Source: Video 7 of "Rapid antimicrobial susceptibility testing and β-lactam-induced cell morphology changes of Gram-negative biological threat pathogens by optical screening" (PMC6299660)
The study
The authors test whether automated time-lapse imaging of bacteria in broth microdilution drug panels, using an optical screening instrument (oCelloScope), can be used for antimicrobial susceptibility testing of Yersinia pestis, Burkholderia mallei and Burkholderia pseudomallei. They also use the image series to look at the cells during drug exposure.

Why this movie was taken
It follows one well of B. pseudomallei 1651 (Bp1651), a wild-type, multidrug-resistant human isolate, in broth containing 16 μg/ml ceftazidime (CAZ, a cephalosporin, a β-lactam antibiotic) at 35 °C. Companion movies show the strain without drug and other strains in drug. Right: label-free greyscale image of the well; no fluorescent marker. Left: the instrument's plot for this well (C3) of the normalized SESA value, an estimate of total bacterial surface area from contrast against the background, versus elapsed time (hh:mm). The plot runs from 00:00 to a little over 12 h; points appear about 10 min apart, although the methods state 20 min. No scale bar is shown.

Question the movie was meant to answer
How do the amount and appearance of the bacteria in this well behave over about 12 h in ceftazidime?

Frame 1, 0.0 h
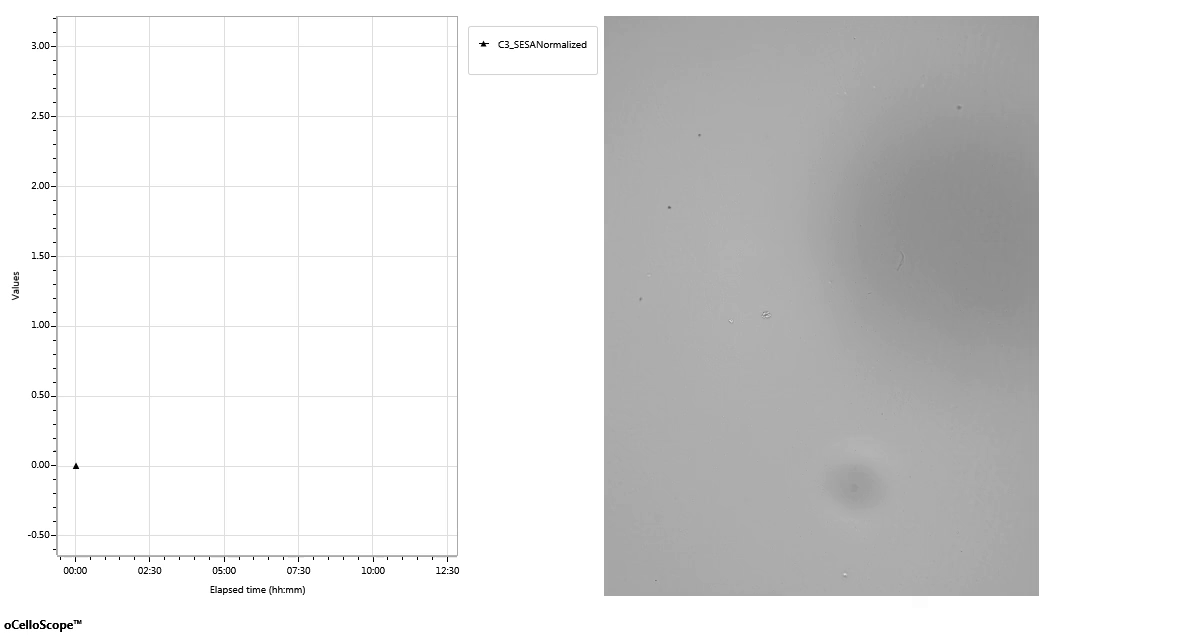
The well holds a dilute inoculum of *B. pseudomallei* at the start of ceftazidime exposure, with no measurable growth yet. These Gram-negative rods grow by inserting new peptidoglycan into their side walls, then build a septum and divide. Ceftazidime crosses the outer membrane and acylates penicillin-binding proteins. In Gram-negatives its main target is usually PBP3, the septal transpeptidase, so susceptible cells often keep elongating without dividing, forming filaments that may later bulge and lyse. Resistant cells can hydrolyse the drug with the β-lactamase PenA, change its target or pump it out. Other work on this strain reports β-lactam resistance involving altered PenA, but this movie cannot identify a mechanism.

The experiment asks whether 16 μg/ml stops biomass gain, only blocks division, or is tolerated. Because SESA measures surface area, filaments can raise it without any rise in cell number, so the curve must be read together with cell shape.

Now the field is nearly empty. A few scattered specks could be cells or debris at this magnification, and no filaments or clusters can be identified. SESA sits at 0.00, the normalized starting value, which does not mean the well is sterile. The broad blurred shadows are probably out-of-focus material, not bacterial mass.

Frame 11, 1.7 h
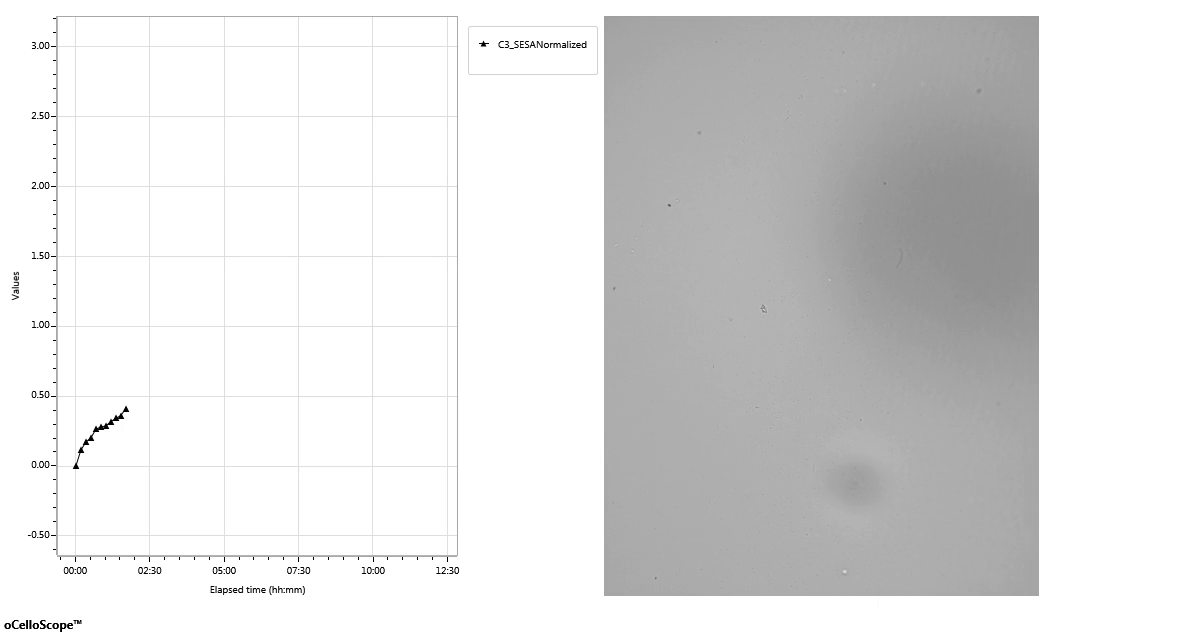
The bacteria probably have not begun substantial growth, even though SESA has climbed to about 0.4. The curve rises fastest in the first 40 minutes, to about 0.27, then nearly levels off around 1 h and creeps upward. The field follows the same course: detectable fine specks increase nearly fourfold in the first 50 minutes and only slightly more by 1.2 h. A population leaving lag phase should accelerate, so this early, slowing rise fits suspended cells and particles settling into the focal plane, or the broth warming and clearing, better than division. The drug-free companion well of this strain shows a similar early rise, so it is not a response to ceftazidime.

The slower rise after 1 h, when specks increase by about a further quarter, could include some cell growth. In susceptible Gram-negatives, PBP3 inhibition lets side-wall synthesis add surface while division is blocked, but resistant cells in lag would also enlarge before dividing. The specks are still dots rather than threads, so the movie cannot yet show whether ceftazidime is acting.

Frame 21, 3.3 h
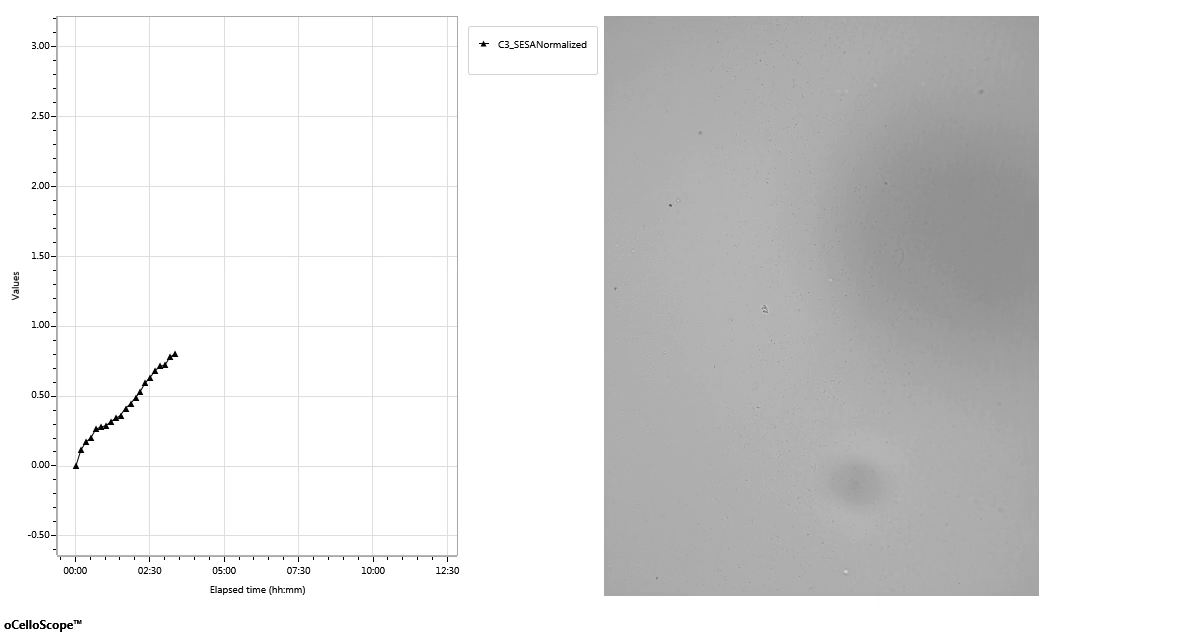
The bacteria have probably left lag phase and are adding surface area despite the ceftazidime. SESA climbs from about 0.4 to 0.8, and its slope steepens between roughly 1.5 and 2.3 h. Settling or warming should fade with time, so this second rise fits cell growth better, and the creep after 1 h was probably its beginning. Faint, fine specks now pepper the broth between the larger particles, which stay put and are likely debris.

Wall synthesis therefore seems to continue, but this does not yet show resistance. If ceftazidime has acylated PBP3, rods could still lengthen through side-wall synthesis; if PenA or another mechanism protects them, they could be dividing normally. The specks are too small to show which, and no clear filaments are visible. The rise eases slightly after about 2.5 h, perhaps an early drug effect, but the change is small and the curve is still climbing, with no sign of a net loss of surface area through lysis.

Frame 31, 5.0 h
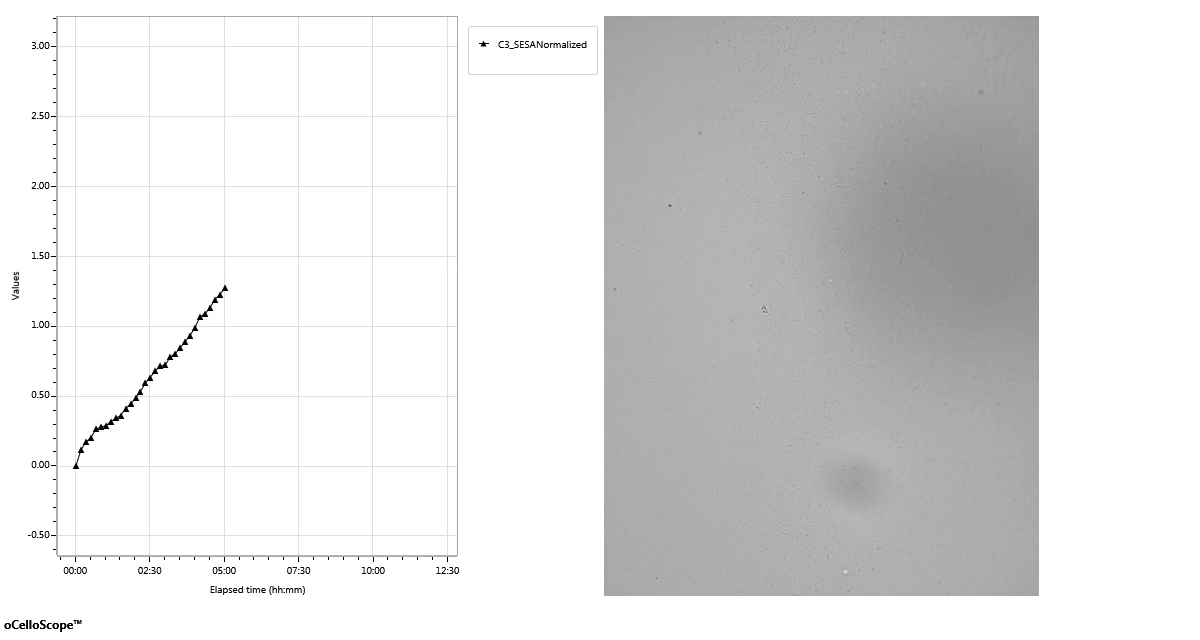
Some of the bacteria are now elongating in ceftazidime while the population goes on growing. From about 3.7–4.2 h thin, curved threads appear among the fine specks, and by 5.0 h dozens are visible where the well is in focus, many of them several times longer than a speck. The drug-free companion well of this strain has almost none at similar crowding. The simplest reading is that ceftazidime reaches PBP3 in these cells and delays septation while side-wall synthesis continues, although unseparated chains could look the same at this resolution.

Division is not blocked throughout the population, because the specks nearly triple over the same interval and still far outnumber the threads. Other work on Bp1651 in 16 μg/ml ceftazidime found this mixture at 4 h: 16 of 100 cells were at least 15 μm long, while 47 stayed at or below 5 μm [PMC7364477].

SESA rises from about 0.8 to 1.28, so the slight easing after 2.5 h did not last and no net loss suggests lysis. The curve cannot separate the two contributions, since threads and new rods both add area.

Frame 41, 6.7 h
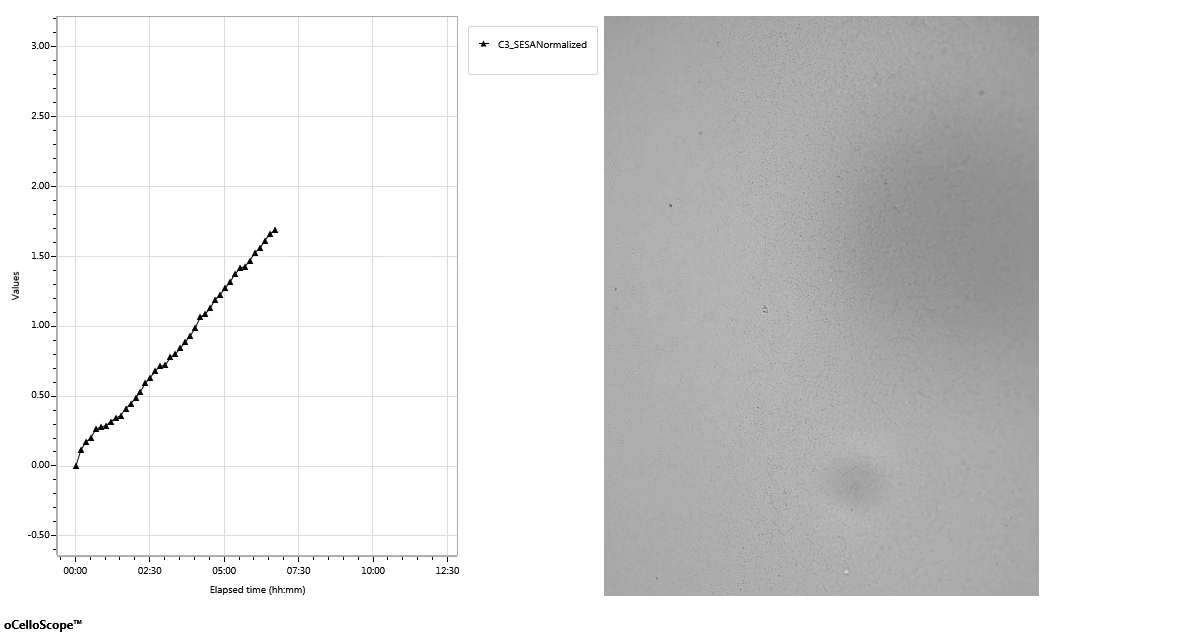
The bacteria keep gaining surface area as a mixed population, with filament-like cells and many short ones growing side by side. The threads become more numerous between 5 and 6.7 h, and the longest are many times the length of a speck. They lie singly through the broth rather than building the dense mat that the drug-susceptible strain ATCC 23343 forms by 5 h in the same ceftazidime concentration. Meanwhile the fine specks about double, so many cells must still be completing septa.

This pattern fits partial inhibition: enough drug reaches PBP3 to delay division in some cells, while others clear or exclude it well enough to divide. Cell-to-cell differences in PenA activity or in drug reaching the periplasm could produce that split, but the movie reports neither. The threads do not visibly swell or burst, although bulging would be hard to see at this magnification.

SESA rises from about 1.28 to 1.69, close to the earlier rate. The brief pause near 5.6 h recovers within a point or two and is probably measurement noise.

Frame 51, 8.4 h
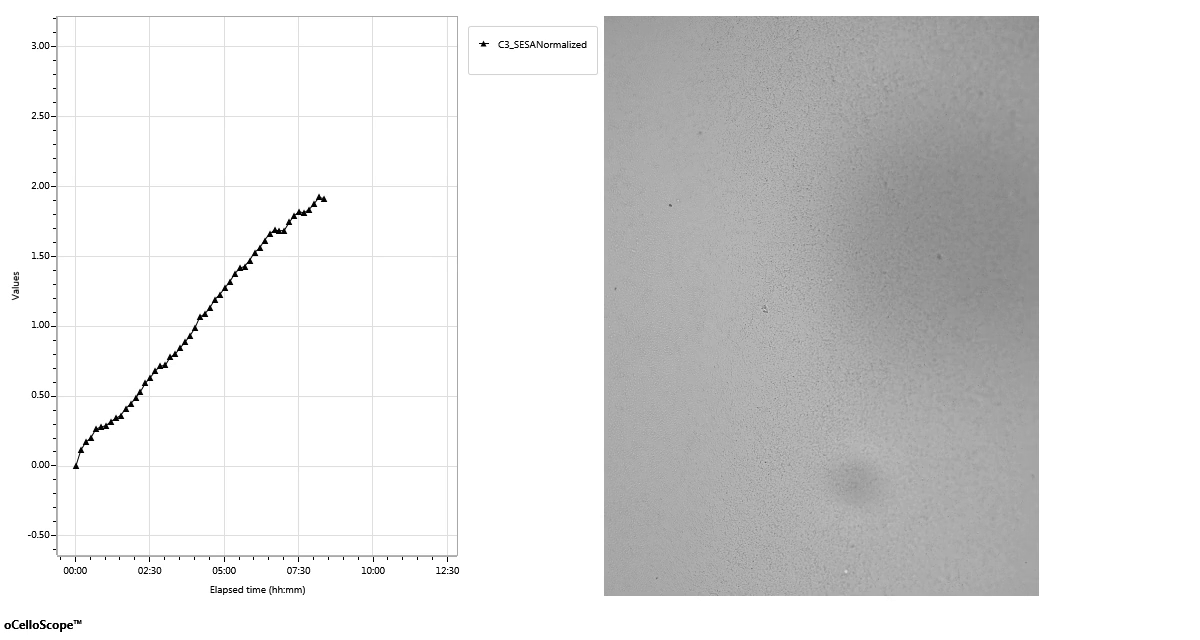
The bacteria become more crowded, and the short cells now dominate the view. Threads can still be picked out at 7 h, but by 8.4 h only occasional short ones stand out from an increasingly even grain. Filaments may be dividing back into rods as the drug's effect eases, for instance as PenA lowers the ceftazidime level, but dense grain would also hide threads that persist. Other work on this strain reports that filaments formed early in sub-inhibitory ceftazidime give way to normal-length cells by stationary phase [PMC7364477].

SESA rises only from about 1.69 to 1.91, roughly half the gain of the previous interval, in small steps and stalls. Growth could be slowing as oxygen or nutrients run down, but SESA also loses sensitivity as cells overlap. In the drug-free ATCC 23343 well it levels near 2 from about 5 h while the broth goes on darkening strongly with cells. Here too the broth begins to darken slightly, as expected if more cells are blocking light. A delayed lytic effect has little support, since neither SESA nor the grain declines.

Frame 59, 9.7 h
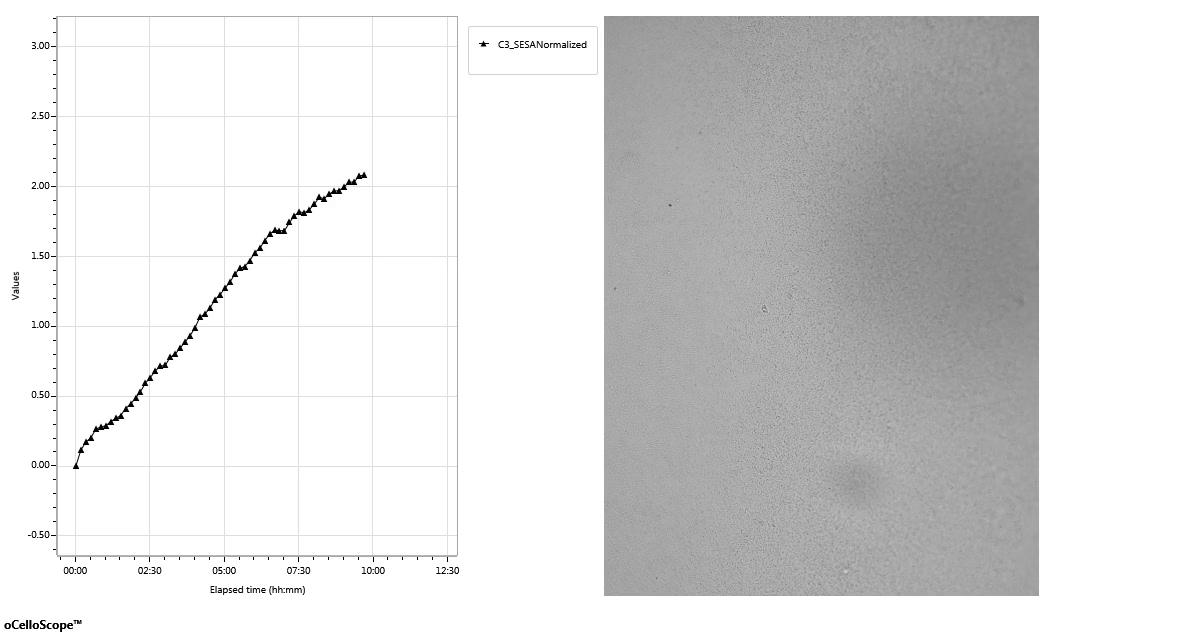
The bacteria keep accumulating nearly ten hours into ceftazidime exposure. SESA rises from about 1.91 to 2.08, or roughly 0.13 per hour, matching the previous interval. The broth also darkens a little further, by about 2%, which fits more cells blocking light and argues against a net loss of cells.

The grain is now fine and even, without distinguishable threads, and resembles the drug-free well of the same strain. That fits short cells making up most of the population, as expected if division has recovered, although a minority of filaments could be hidden in the crowd. The contrast with ATCC 23343 in the same drug is clear: its filament mat stays in place, its SESA drifts down after about 5.5 h, and its field becomes lighter rather than darker.

The slower SESA rise may reflect crowding, limited oxygen or nutrients, or some remaining drug restraint. Some cells could be lysing while others grow, because SESA reports only net area. Resistance with an early, partial block of division remains the best reading, though the movie cannot reveal the mechanism.

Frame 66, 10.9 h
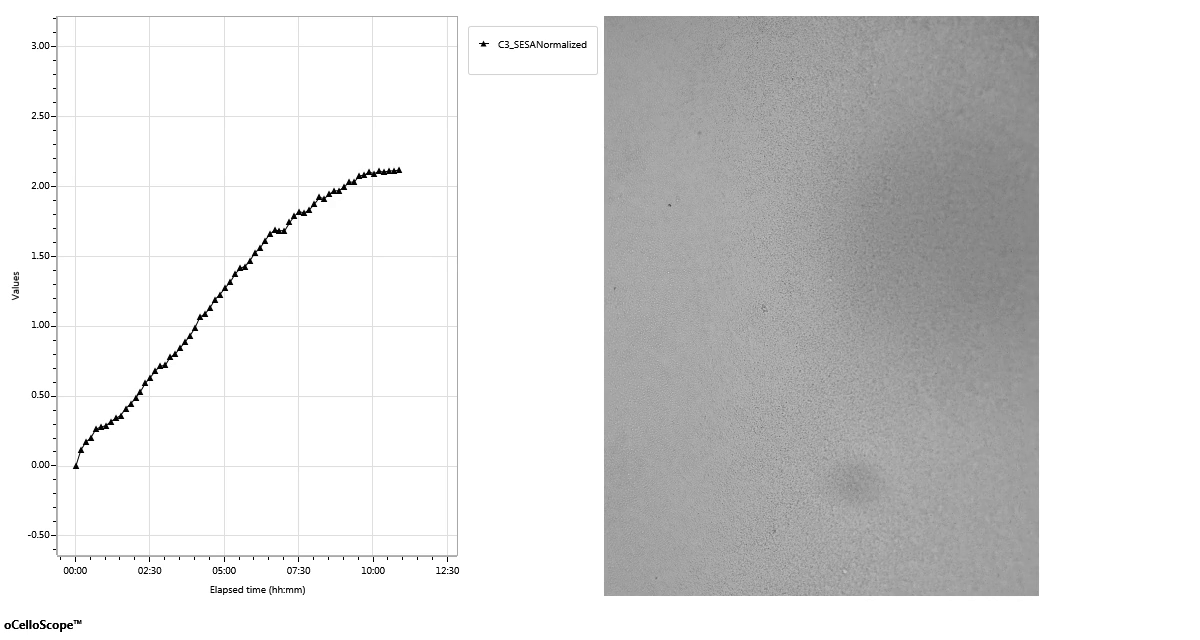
The bacteria have almost stopped adding measurable surface area, but the population is probably still growing. SESA reaches about 2.10 near 9.9 h and then stays between roughly 2.09 and 2.12. Over the same hour the whole field darkens by about 2%, at least as fast as before, which fits more cells blocking light. The fine grain still fills the broth, with no clearing and no distinguishable threads.

The plateau is therefore better explained by cells overlapping until SESA can register little more than by a halt in growth. The drug-free ATCC 23343 well supports this: its SESA also levels near 2 while its broth continues to darken for hours. Growth may still be slowing as oxygen or nutrients run down, because the darkening is not calibrated to cell number. A delayed lytic effect of ceftazidime is unlikely, since widespread lysis should lighten the broth. The plateau does not show that the drug has finally worked.

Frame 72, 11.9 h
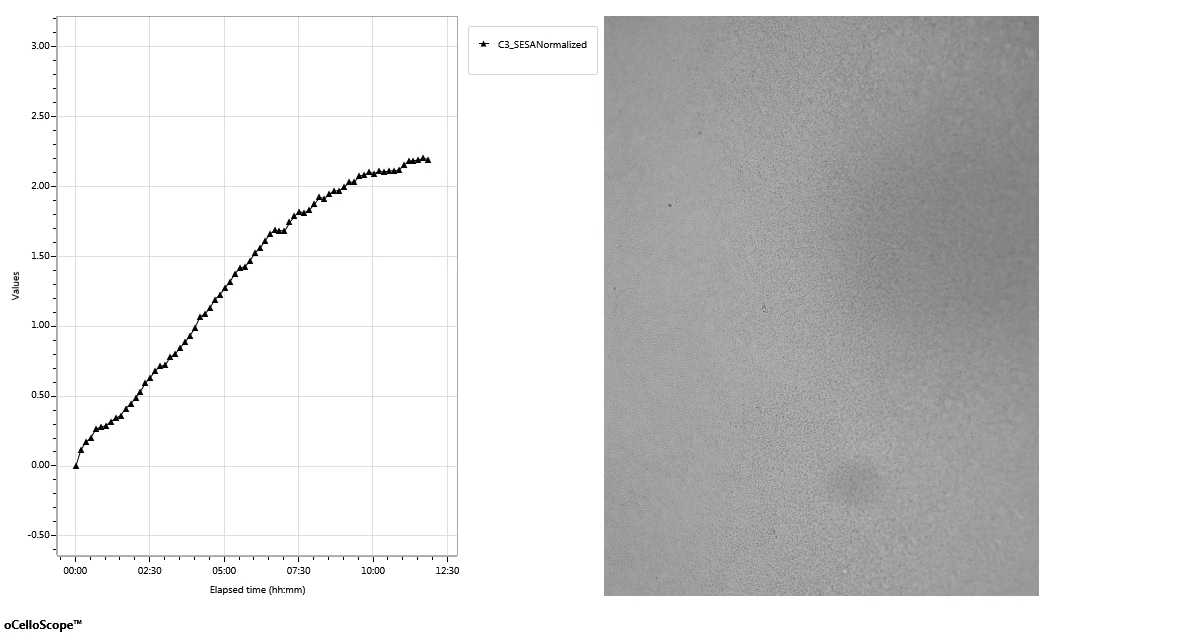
The bacteria persist as a dense population after nearly twelve hours in ceftazidime and are probably still increasing slowly. SESA steps from about 2.12 to 2.18 just after 10.9 h, then holds near 2.19. The step lasts several points but is small, and could reflect a little more growth or cells shifting into focus. The broth darkens unevenly by a further 2% or so, which again points to more cells than the nearly flat curve suggests.

The grain neither clears nor shows distinguishable threads, so the filament-like cells that were conspicuous between about 4 and 7 h no longer stand out. Their division back into short cells is the likely explanation, but masking by the crowd cannot be ruled out. Widespread lysis and a lasting, population-wide division block have no support. Over the run, an early phase of partial elongation followed by a dense suspension of short-looking cells best fits a resistant population that outgrows the drug's initial effect.

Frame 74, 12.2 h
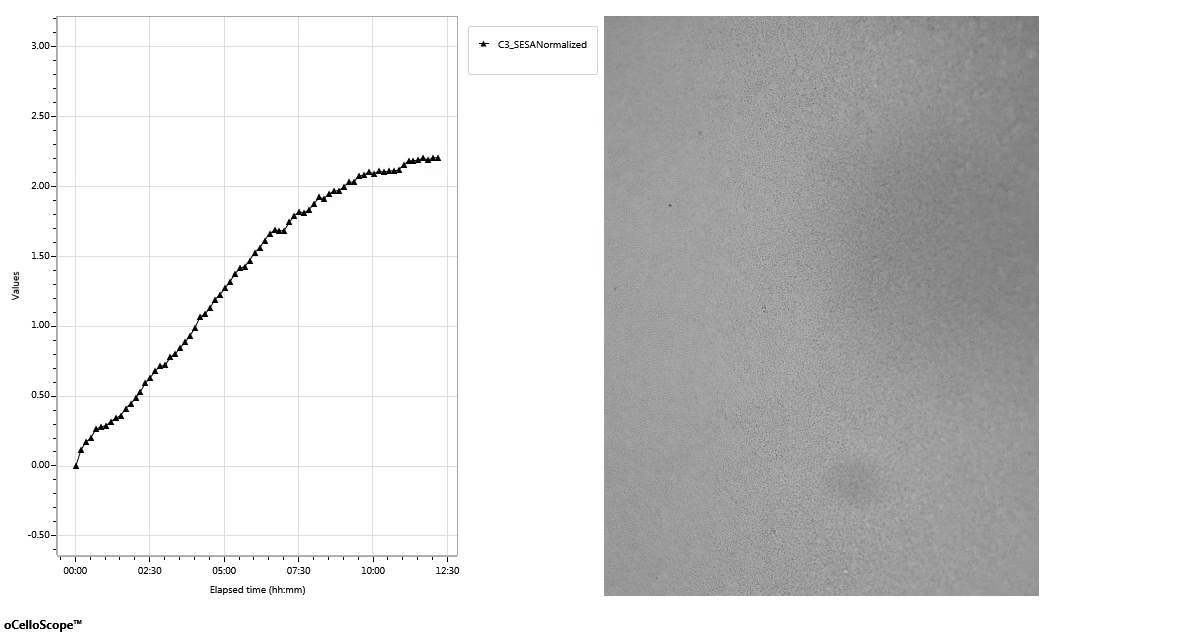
The bacteria barely change in this last quarter hour: SESA stays near 2.20 and the fine grain persists, without clearing or distinguishable threads. The broth ends slightly darker still, so stationary phase has not been demonstrated; crowding is probably hiding further gain from SESA. The signal cannot show how many cells are alive.

Across the run, growth in 16 μg/ml ceftazidime indicates resistance, and the early threads show that resistant cells can still respond visibly to the drug. Other work places this strain's inhibitory concentration far higher, at 256 μg/ml [PMC6045580] or above 128 μg/ml [PMC7364477], so this well is sub-inhibitory. Deleting penA lowered that value 256-fold [PMC6045580], which makes overproduced, altered PenA the leading explanation: it would destroy enough drug for septation to continue or resume. The movie does not test this. The drug-free well reaches a similar final SESA, about 2.0, but its broth darkens earlier and further, so some restraint by ceftazidime remains possible; the two wells' starting numbers and focus are not matched.

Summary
*B. pseudomallei* rods grow by adding peptidoglycan to their walls and divide by building a septum. Ceftazidime blocks wall transpeptidases, chiefly the septal enzyme PBP3 in Gram-negatives, so affected cells often form filaments and may lyse. Here the well starts almost empty (0.0 h). SESA jumps to about 0.27 in 40 minutes, probably from settling or warming, and creeps until about 1.5 h. The bacteria then add surface area at a nearly steady rate, reaching 0.8 at 3.3 h and 1.69 at 6.7 h. From about 3.7–4.2 h thin, filament-like threads appear among the multiplying specks and are conspicuous until about 7 h, so some cells delay division while others continue. As the broth fills, the threads give way to, or are hidden by, an even grain of short-looking cells. SESA gain halves after 6.7 h and nearly stops around 10 h, ending near 2.20, but the broth keeps darkening. The population was therefore probably still growing while crowding saturated the signal.

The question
The bacteria in this well increase over about 12 h in 16 μg/ml ceftazidime, from scattered specks to a dense suspension, without visible collapse: compare 0.0, 3.3, 6.7 and 12.2 h. Their appearance changes on the way: mostly dots to 3.3 h, a mixture of dots and threads at about 4–7 h (clearest at 5–6.7 h), then an even grain. The drug-free well of this strain shows almost no threads at similar crowding, whereas susceptible ATCC 23343 in the same drug becomes a persistent filament mat. Sustained growth with partial, apparently temporary elongation fits resistance at a sub-inhibitory concentration. SESA alone would mislead, because the filament mat also reaches about 2.0. The movie does not give cell number, viability or doubling time, cannot separate filaments from unseparated chains, and does not test the mechanism.

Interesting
1. Only some cells elongate. Cells may differ in PenA activity, drug entry or cell-cycle stage, so PBP3 is blocked for longer in some than in others. Moderate confidence that the population is mixed, low for the cause; test with single-cell time-lapse of a PenA reporter plus a membrane dye, following length and septation.

2. The threads cease to be distinguishable after about 8 h. They may divide into rods as PenA clears the drug from the broth, or simply be masked. Moderate confidence in recovery, because other work reports a return to normal length in this strain [PMC7364477]; test by diluting late samples for microscopy, measuring residual ceftazidime, and adding fresh drug at 8 h.

3. SESA levels near 2 while the broth goes on darkening, here and in drug-free wells. The nearly linear rise also occurs without drug, so neither shape is good evidence of drug restraint. Moderate to high confidence; compare SESA with plate counts and optical density in diluted samples.

